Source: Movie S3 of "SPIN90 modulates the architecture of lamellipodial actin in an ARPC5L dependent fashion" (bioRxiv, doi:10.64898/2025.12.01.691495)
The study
The authors use purified proteins and mouse B16-F1 melanoma cells to ask how SPIN90, an activator of the actin-nucleating Arp2/3 complex, works with Arp2/3 complexes containing different subunit isoforms (ArpC5 or ArpC5L), and what this does in lamellipodia, the thin actin-rich sheets at the cell edge.

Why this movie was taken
To view both proteins in the same living cell. NeonGreen is fused to ArpC5L at its own gene (green; some ArpC5L stays unlabelled). Full-length Ruby-SPIN90 is transiently overexpressed (magenta). Cells are on laminin. Left panel: merge; middle: ArpC5L alone; right: SPIN90 alone, both in inverted grey (darker means more signal). Circles added by the authors mark selected spots: yellow in the merge, cyan in the single channels. Imaged by instant structured illumination microscopy, one frame per second; the printed clock runs from 00:00 to 00:14. Scale bar length is not stated.

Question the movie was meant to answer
Where are ArpC5L and SPIN90 in the cell, does either signal change position over time, and how do the two compare?

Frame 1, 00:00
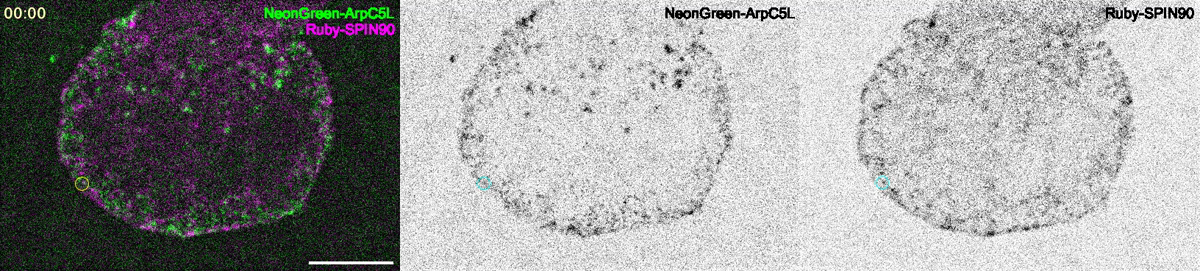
This melanoma cell has spread on laminin and surrounded its visible margin with a lamellipodium, a thin sheet of actin filaments growing against the membrane. In such sheets, WAVE normally activates Arp2/3 at the membrane to build new branches on existing filaments. As the filaments polymerize at their membrane-facing ends, the network, with Arp2/3 in its branches, flows rearward and is taken apart. SPIN90 works differently in purified systems: with Arp2/3 it starts unbranched filaments without needing a mother filament, and can stay with the complex at the new filament's pointed end. Rearward movement of SPIN90 together with ArpC5L would therefore suggest that both are built into the network, whereas SPIN90 held at the membrane would stay with the edge.

At 00:00 both proteins are concentrated in the peripheral band as uneven puncta. SPIN90 traces much of the outermost margin and also fills the cytoplasm diffusely, probably as an unbound pool enlarged by overexpression. ArpC5L extends somewhat deeper behind the edge and forms larger clusters toward the cell body, possibly on endosomes. Overlap is partial: many puncta carry mainly one label, though the circled spot just inside the margin appears to contain both. Unlabelled ArpC5L and the weak signal could hide some pairing, and one frame cannot reveal flow.

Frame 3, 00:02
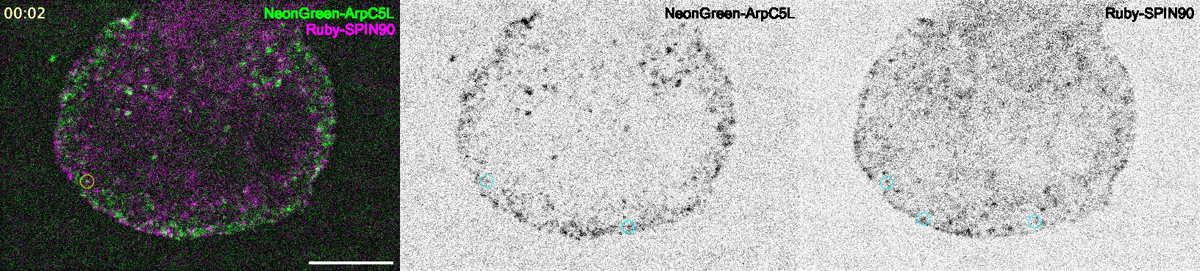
The lamellipodium is pushing outward while its Arp2/3 and SPIN90 move the other way. Over two seconds both flanks advance, and a small notch appears at the lower right where the margin has not kept pace. Behind the edge, the fine puncta of both proteins shift toward the cell body as a pattern, about as fast as the margin moves out. The spot carrying both labels joins this drift, so the gap between it and the edge widens. That is what complexes built into the actin network should do as polymerization at the membrane drives it rearward, and SPIN90 held only at the membrane should not.

The first newly circled ArpC5L and SPIN90 spots near the lower margin also step inward, though over one second each step is close to the noise. A second SPIN90 spot has just been marked.

SPIN90 still lines the margin in changing patches, so probably one pool stays at or keeps arriving at the membrane while some molecules enter the network. The shared drift is firmer evidence than any single track, because spots this faint are easily misidentified.

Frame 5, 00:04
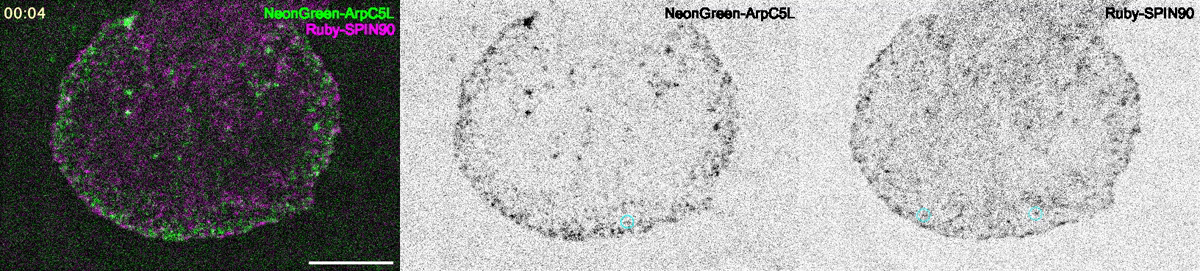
The actin network under the lower margin is carrying both Arp2/3 and SPIN90 rearward. The circled ArpC5L spot and the first-established and newer SPIN90 spots all move toward the cell body, with one SPIN90 spot keeping pace with ArpC5L and the other, on the side nearer the notch, travelling somewhat further. The edge there creeps forward and most large ArpC5L clusters deeper in the cell stay put, so stage drift is an unlikely cause. Uncircled puncta of both proteins in the band shift inward too. Both proteins are therefore probably attached to the same flowing network, although the SPIN90 spots need not contain ArpC5L.

The spot carrying both labels edges inward until 00:03 and cannot be picked out at 00:04. It may have come apart as the network was remodelled, but bleaching, defocus or signal lost in noise could equally end the track.

SPIN90 still outlines much of the advancing margin as a thin, patchy rim, while ArpC5L fills a deeper band. SPIN90 is also enriched at several deep ArpC5L clusters at 00:03 and 00:04, so the two proteins probably meet away from the lamellipodium as well.

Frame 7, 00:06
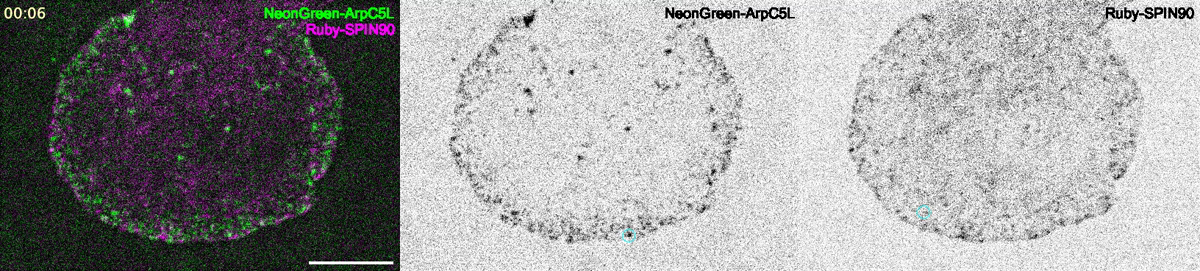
The lamellipodium keeps supplying ArpC5L-containing Arp2/3 near its edge while older spots are carried back and lost behind it. The circled ArpC5L spot continues inward to 00:05. By 00:06 the circle surrounds a bright spot much closer to the lower margin, too far outward to be the same one carried on, so it is probably a newly incorporated complex starting its own track.

The remaining SPIN90 spot keeps drifting toward the cell body at much the same slow rate as since 00:02. Each step is near the noise, but they run in one direction, which fits rearward flow. The other SPIN90 track ends after 00:04, which could mean release, bleaching or defocus. Short tracks in both channels fit turnover in the network, but do not prove it.

SPIN90 still lines the margin in a flickering rim. The lower right notch sharpens into a cleft as neighbouring edge pushes outward, suggesting locally uneven protrusion. Most deep ArpC5L clusters, possibly endosomal, change brightness but hold position. A few wander, in no shared direction, as vesicles might and a flowing sheet would not.

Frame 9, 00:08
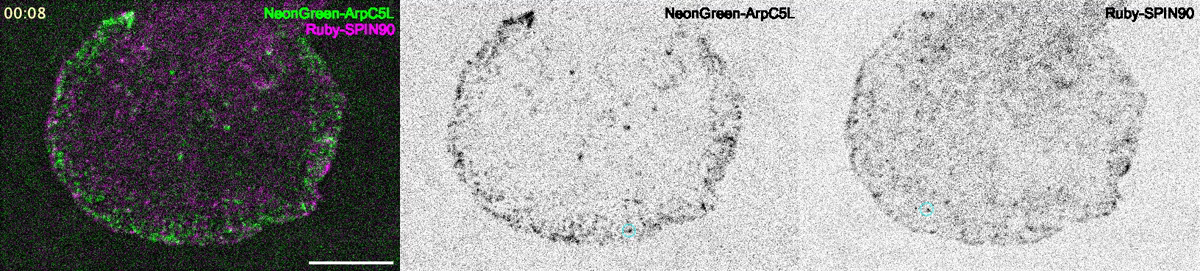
The flowing actin network is carrying both ArpC5L-containing Arp2/3 and SPIN90 toward the cell body. The ArpC5L spot that began near the lower margin steps inward each second. The SPIN90 spot continues the inward drift it has shown since it was first marked, covering nearly the same distance as ArpC5L in these two seconds. Around the margin, uncircled puncta of both proteins shift rearward as well. The lower edge moves outward meanwhile and most deep ArpC5L clusters stay fixed, so the spots are not being displaced with the whole cell. This pattern fits assembly near the membrane followed by retrograde flow. The tracks are separate, so they show shared transport, not one shared complex.

On the right flank above the cleft, both proteins are dense in neighbouring, partly overlapping patches, and the ArpC5L band there deepens. This could be a local burst of Arp2/3 recruitment, or the sheet beginning to ruffle, which would stack more signal in the same place. Elsewhere SPIN90 still outlines the edge, consistent with a membrane-associated pool.

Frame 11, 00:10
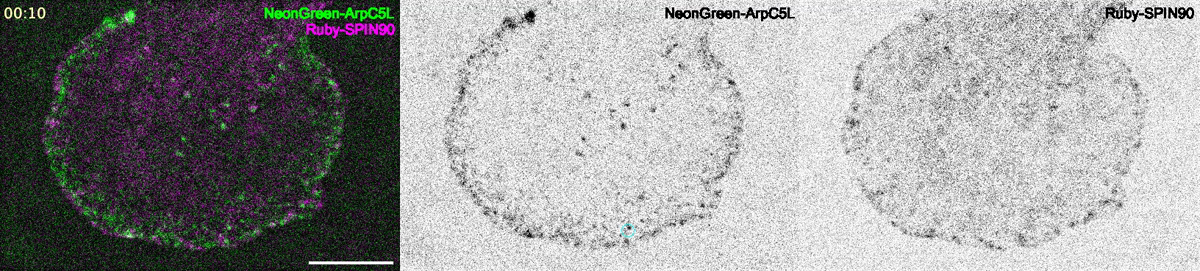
The dense patches above the right cleft are short-lived. At 00:09 the ArpC5L there is weaker and spread out, and SPIN90 lies more diffusely, reaching down to the cleft. By 00:10 SPIN90's patch is gone and ArpC5L has narrowed to a thin rim. Loss within about two seconds fits a brief ruffle settling better than sustained Arp2/3 recruitment. However, at 00:09 the ArpC5L band also dims along the lower margin while several deep clusters sharpen, so a small focus change probably contributes.

SPIN90 spots stand out at several deep ArpC5L clusters at 00:09. Most weaken by 00:10, but one persists, again suggesting that the two proteins meet away from the lamellipodium. SPIN90 colocalizes with the early-endosome marker EEA1 in other cells [PMC3858329], so these may be endosomes, but no marker shows this.

The circled ArpC5L spot keeps moving rearward, a little more slowly than in the previous two seconds, while the lower edge advances and the gap between them widens. The SPIN90 track ends after 00:08, through release, bleaching or defocus, but other SPIN90 puncta in the band still drift inward. SPIN90 also lines the margin in shifting patches, including denser ones on the left flank, consistent with continued membrane association.

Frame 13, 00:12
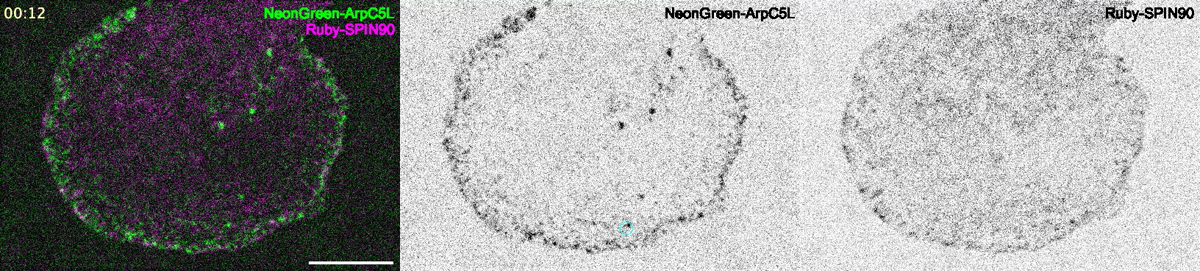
The actin network is still carrying Arp2/3 rearward at the lower margin, and SPIN90 with it. The circled ArpC5L spot moves inward again, mostly by 00:11, while the nearby edge pushes outward. No SPIN90 spot is circled now, but the faint SPIN90 puncta in the band shift inward about as far as the ArpC5L ones, so the two still travel together.

An ArpC5L spot further back, which had been drifting inward, is now almost still. It may have reached the slower network behind the lamellipodium. Adherent cells often have such a boundary, where fast lamellipodial flow gives way to slow flow [PMC2535565]. It could also sit on a vesicle.

The right cleft softens as the margin beside it fills out, suggesting that protrusion has caught up locally.

SPIN90 still follows the edge, most continuously along the lower margin at 00:11, but is fainter by 00:12 while ArpC5L keeps its broad band. SPIN90 release or bleaching could explain this.

Deeper in the cell, three ArpC5L clusters stand out by 00:12 with little movement as others fade, consistent with separate, possibly endosomal Arp2/3, although focus may contribute.

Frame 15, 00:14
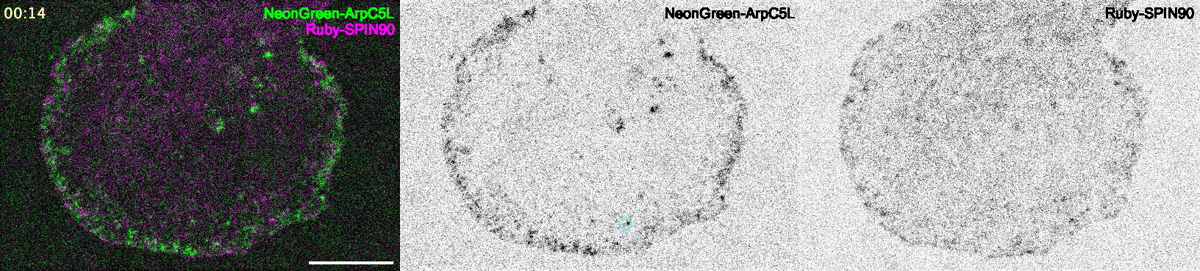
The actin network under the lower margin is still moving its ArpC5L-containing Arp2/3 rearward. The circled spot shifts toward the cell body in both seconds while the edge moves on outward. Since 00:06 it has moved inward in every frame, and its distance from the edge has grown about fourfold, as expected of a complex held in a steadily flowing network. Flow of both proteins behind this margin is slower than at the start, while the lower edge now advances faster. The network may be gripping the laminin more firmly, so that more of its growth pushes the membrane forward, but adhesions are not labelled.

SPIN90 still marks the margin in changing patches, on both flanks and along the lower edge. Since 00:00 its rim has lost about a third of its signal, the diffuse cytoplasmic pool only about a seventh, and the ArpC5L band almost nothing. Uniform bleaching alone would not give that difference, so some SPIN90 may have left the margin, although a bound pool could bleach faster than a mixing one.

At 00:14, faint SPIN90 signal reappears at two deep ArpC5L clusters, barely above background. Those clusters were similarly bright at 00:13 without it, so bleed-through is unlikely.

Overall, the movie supports a membrane-associated SPIN90 pool and a second pool flowing rearward with ArpC5L. Pairing within one complex remains weakly supported.

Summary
The melanoma cell advances its lamellipodium by assembling actin against the membrane, while the network flows back toward the cell body. From 00:00 to 00:14 the visible cell area grows by about a fifth. The margin moves outward on both flanks and below, unevenly around a right-hand notch that appears by 00:02, deepens into a cleft by 00:06 and softens by 00:12. ArpC5L-containing Arp2/3 stays in a punctate band behind the edge. SPIN90 forms a thinner, patchy rim over a diffuse cytoplasmic pool, and the rim is fainter by the end.

A spot carrying both labels moves inward until 00:03 and is lost by 00:04. Separate circled ArpC5L and SPIN90 spots move inward throughout their tracks, and the last ArpC5L spot does so steadily from 00:06 to 00:14. Uncircled puncta of both proteins shift rearward together around the margin, about as fast as the edge advances. Flow is fastest near the edge, slower further back and almost absent among the deep clusters. New Arp2/3 normally enters near the membrane and leaves as the network is remodelled. The short tracks fit this, but bleaching or defocus could also end them.

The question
Largely answered for position and movement. Both proteins occupy the lamellipodium: ArpC5L as a deeper punctate band plus clusters toward the cell body, SPIN90 as a thin marginal rim, scattered spots and a diffuse pool (clear at 00:00 and 00:04). Both change position. Puncta of each move rearward at similar speeds in every interval while the edge advances, whereas SPIN90 also persists in patches at the moving edge. Some of each has therefore probably joined the same flowing network. In the companion movie of a SPIN90 fragment that lacks its Arp2/3-binding region, SPIN90 instead moves outward with the edge while ArpC5L still flows back, so the flow probably depends on binding Arp2/3. Pairing within single spots is only weakly shown, by one short double-labelled track, and fine-scale overlap in the band is low. Noise, unlabelled ArpC5L, SPIN90 overexpression and a single cell limit the comparison.

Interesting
First, deep ArpC5L clusters, most of them stationary, carry extra SPIN90 in most frames, most clearly at 00:03 and 00:09. They may be endosomes where SPIN90 meets Arp2/3. SPIN90 colocalizes with EEA1 on early endosomes in other cells [PMC3858329]. Confidence is moderate for the meeting and low for endosomes. Endosomal markers such as VPS35 or EEA1, with endogenously tagged SPIN90, would test it.

Second, as flow behind the lower margin slows by about a third, the edge there speeds up by a similar amount. Total actin assembly may be steady while adhesion turns more of it into protrusion. New adhesions slow lamellipodial flow in other spreading cells [PMC2535565]. Confidence is low, from one stretch of margin. Imaging paxillin with actin flow, on high and low laminin, would test it.

Third, the margin keeps advancing although the SPIN90 rim loses about a third of its signal, more than the cytoplasmic pool, while the ArpC5L band holds. Steady protrusion may not need a strong SPIN90 rim. Confidence is low, since bleaching may contribute. Photobleaching recovery at the edge and acute SPIN90 depletion while measuring protrusion would test it.

